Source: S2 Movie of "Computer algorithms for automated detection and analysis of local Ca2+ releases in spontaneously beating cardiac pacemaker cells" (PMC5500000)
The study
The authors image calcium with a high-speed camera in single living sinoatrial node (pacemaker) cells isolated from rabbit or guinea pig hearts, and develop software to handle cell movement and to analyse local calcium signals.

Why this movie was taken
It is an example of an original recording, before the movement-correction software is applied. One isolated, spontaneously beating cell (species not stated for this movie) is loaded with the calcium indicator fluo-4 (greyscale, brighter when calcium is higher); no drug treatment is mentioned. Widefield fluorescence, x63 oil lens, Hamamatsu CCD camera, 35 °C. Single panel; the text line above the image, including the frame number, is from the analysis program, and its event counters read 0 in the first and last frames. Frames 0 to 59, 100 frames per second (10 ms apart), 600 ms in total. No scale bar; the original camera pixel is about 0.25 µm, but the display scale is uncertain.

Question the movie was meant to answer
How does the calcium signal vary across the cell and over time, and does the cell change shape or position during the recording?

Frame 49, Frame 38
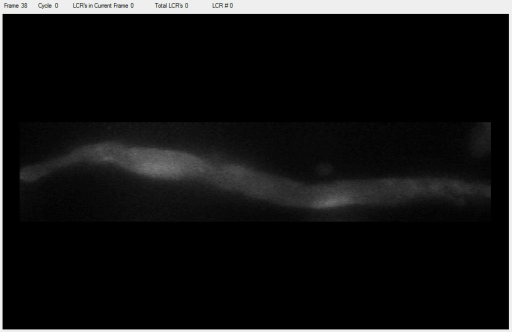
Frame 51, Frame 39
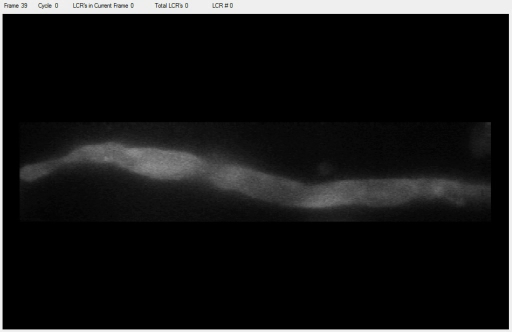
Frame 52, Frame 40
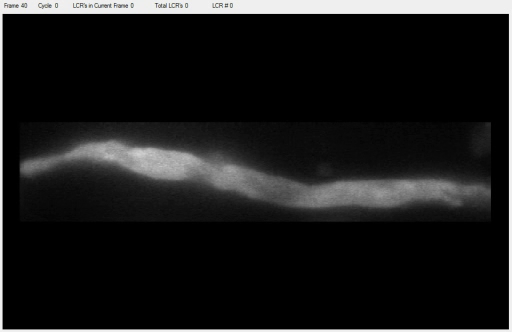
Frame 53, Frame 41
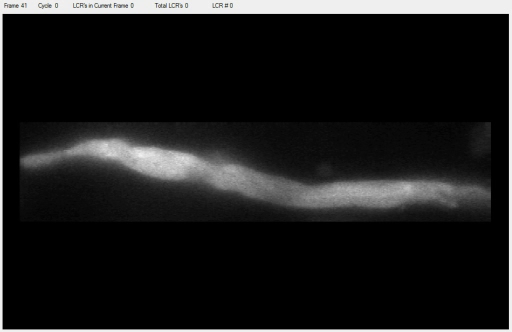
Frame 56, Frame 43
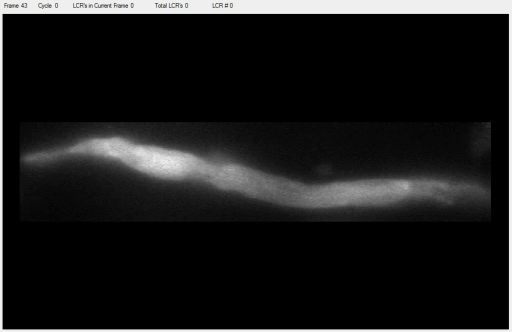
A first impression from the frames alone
The neck that released calcium early in diastole stays relatively dim in the next beat. Seen: a sharp LCR appears in the neck about 80 ms before the second upstroke. From the upstroke (frame 51) the neck is a darker band between the nuclear segment and the body. The notes measured a smaller gain there than in the first beat (18% against 44% in the upstroke frame; peak about 2.7 against 3.2 times rest), while the body beyond the bend reached about 3.5 both times. In the first cycle a weaker spot in the same neck, seen about 10-40 ms before the upstroke, left no such band. Inference: the size or lead time of an LCR may set how refractory its ryanodine receptors are, or how empty its local store is, when the action potential arrives. LCRs would then shape the next transient's spatial pattern as well as help trigger it.

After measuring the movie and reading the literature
Early calcium release may weaken local next beat
In one pacemaker cell filmed for two beats, two patches were each dimmer in the beat before which they had released calcium early, but other patches did not follow the rule clearly and the cause was not tested.

First the failures: the test this claim needs, many motion-corrected beats and cells with a store signal, cannot be run here. The one independent multi-beat movie, S1, did not show the relation over 19 beat pairs; its correlations were mostly null or positive. S1 is sparsely sampled and uncorrected for motion, so this is a weak negative, but it lowers confidence.

A pacemaker cell releases small local calcium signals (LCRs) shortly before each beat. The first reader proposed that a site which fires early gives less when the beat comes. I compared the two recorded beats of one cell at matched places and phases.

The measured deficit is real in the pixels. The neck beside the nuclear segment rises 70-80 ms before the second upstroke, having been flat until the last frame before the first. It then reaches about 3.1 times rest against 3.6, while the far body is unchanged. The difference, 17% at its centre, fades to 9% and 5% during the decay, so upstroke timing does not explain it. The dark strip by eye is poor evidence: beat 1 has one too.

A second site supplies an internal control. The bend released early before beat 1 but only about 20 ms before beat 2, and its transient was 9-17% larger in beat 2. Thus 2 of 2 strongly differing sites show the inverse relation, in opposite beats. A segment that released before both beats changed little. Along the cell the changes correlate at r=-0.90, and -0.85 in the authors' motion-corrected version of the same recording.

The pattern is not general along the cell. Without those two sites r is -0.17. A place beside the bend (x=344) and one near the right end (x=440) released more before beat 1 without a matching deficit, and the left arm changed in the wrong direction. The middle segment peaks as high as the body although it fires early in both beats. Shape at matched phases differs by up to about 1.5 pixels, and focus was not measured.

I favour local store depletion or receptor refractoriness, at about 55%. This mechanism is inferred and untested; movement or focus and chance are the main rivals.

In the passages and figures I examined, the source paper shows LCRs and states the reverse influence, the beat resetting the store; Figs 3, 6, 7 and S1 Table stayed unopened. The nearest paper opened, PMC3695077, also describes that reverse direction. What is left as new is one two-beat example of the LCR-to-transient direction in a pacemaker cell: a new case of a known kind.

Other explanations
1. Contraction, focus or thickness differs between beats (20%). For: widefield; focus not measured; matched spine positions differ by up to about 1.5 px and widths by up to 6% at clock 8-11; some regions without LCR differences change by 5-7%. Against: the two largest changes sit at the LCR sites with opposite signs, and S3 agrees.
2. Chance: beat-to-beat variation unrelated to LCRs (15%). For: n=2 beats, and S1 is negative. Against: spatial match of the maps.
3. Different preceding interval (7%). For: the nucleus was about 8-13% below its later rest value at clock 0-2; what happened before clock 0 was not recorded. Against: predicts one sign everywhere.
4. Upstroke timing or dye saturation (3%). Against: deficit lasts into the decay and is robust to one-frame lag changes.

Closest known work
Nearest opened: PMC3695077 (keyword passages): 2D calcium recordings of pacemaker cells; transient depletes the store and interrupts LCRs. Same: release leaves the store temporarily unable to release. Differs: transient-to-LCR direction.
PMC5562330 (keyword passage): model, store depleted by the transient and refilled before LCRs. Same difference.
Not opened, abstract openings only: PMC5796647 (refractoriness of ventricular spark sites), PMC3563653 (receptor refractoriness model), PMC9855423 (atrial alternans).
Left as new: LCR-to-next-transient, mapped in one pacemaker cell; not found in six title/abstract searches.

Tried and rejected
Needed but impossible here: regression over many motion-corrected beats and cells; store calcium indicator; voltage; focus measure. S1 over 19 beat pairs, several windows and detrendings, did not support the claim. Increment correlations (-0.92, -0.95) share terms and are not used. Spatial-shift nulls are coarse because columns are autocorrelated. The visible dark band alone was rejected as evidence because beat 1 has one too.

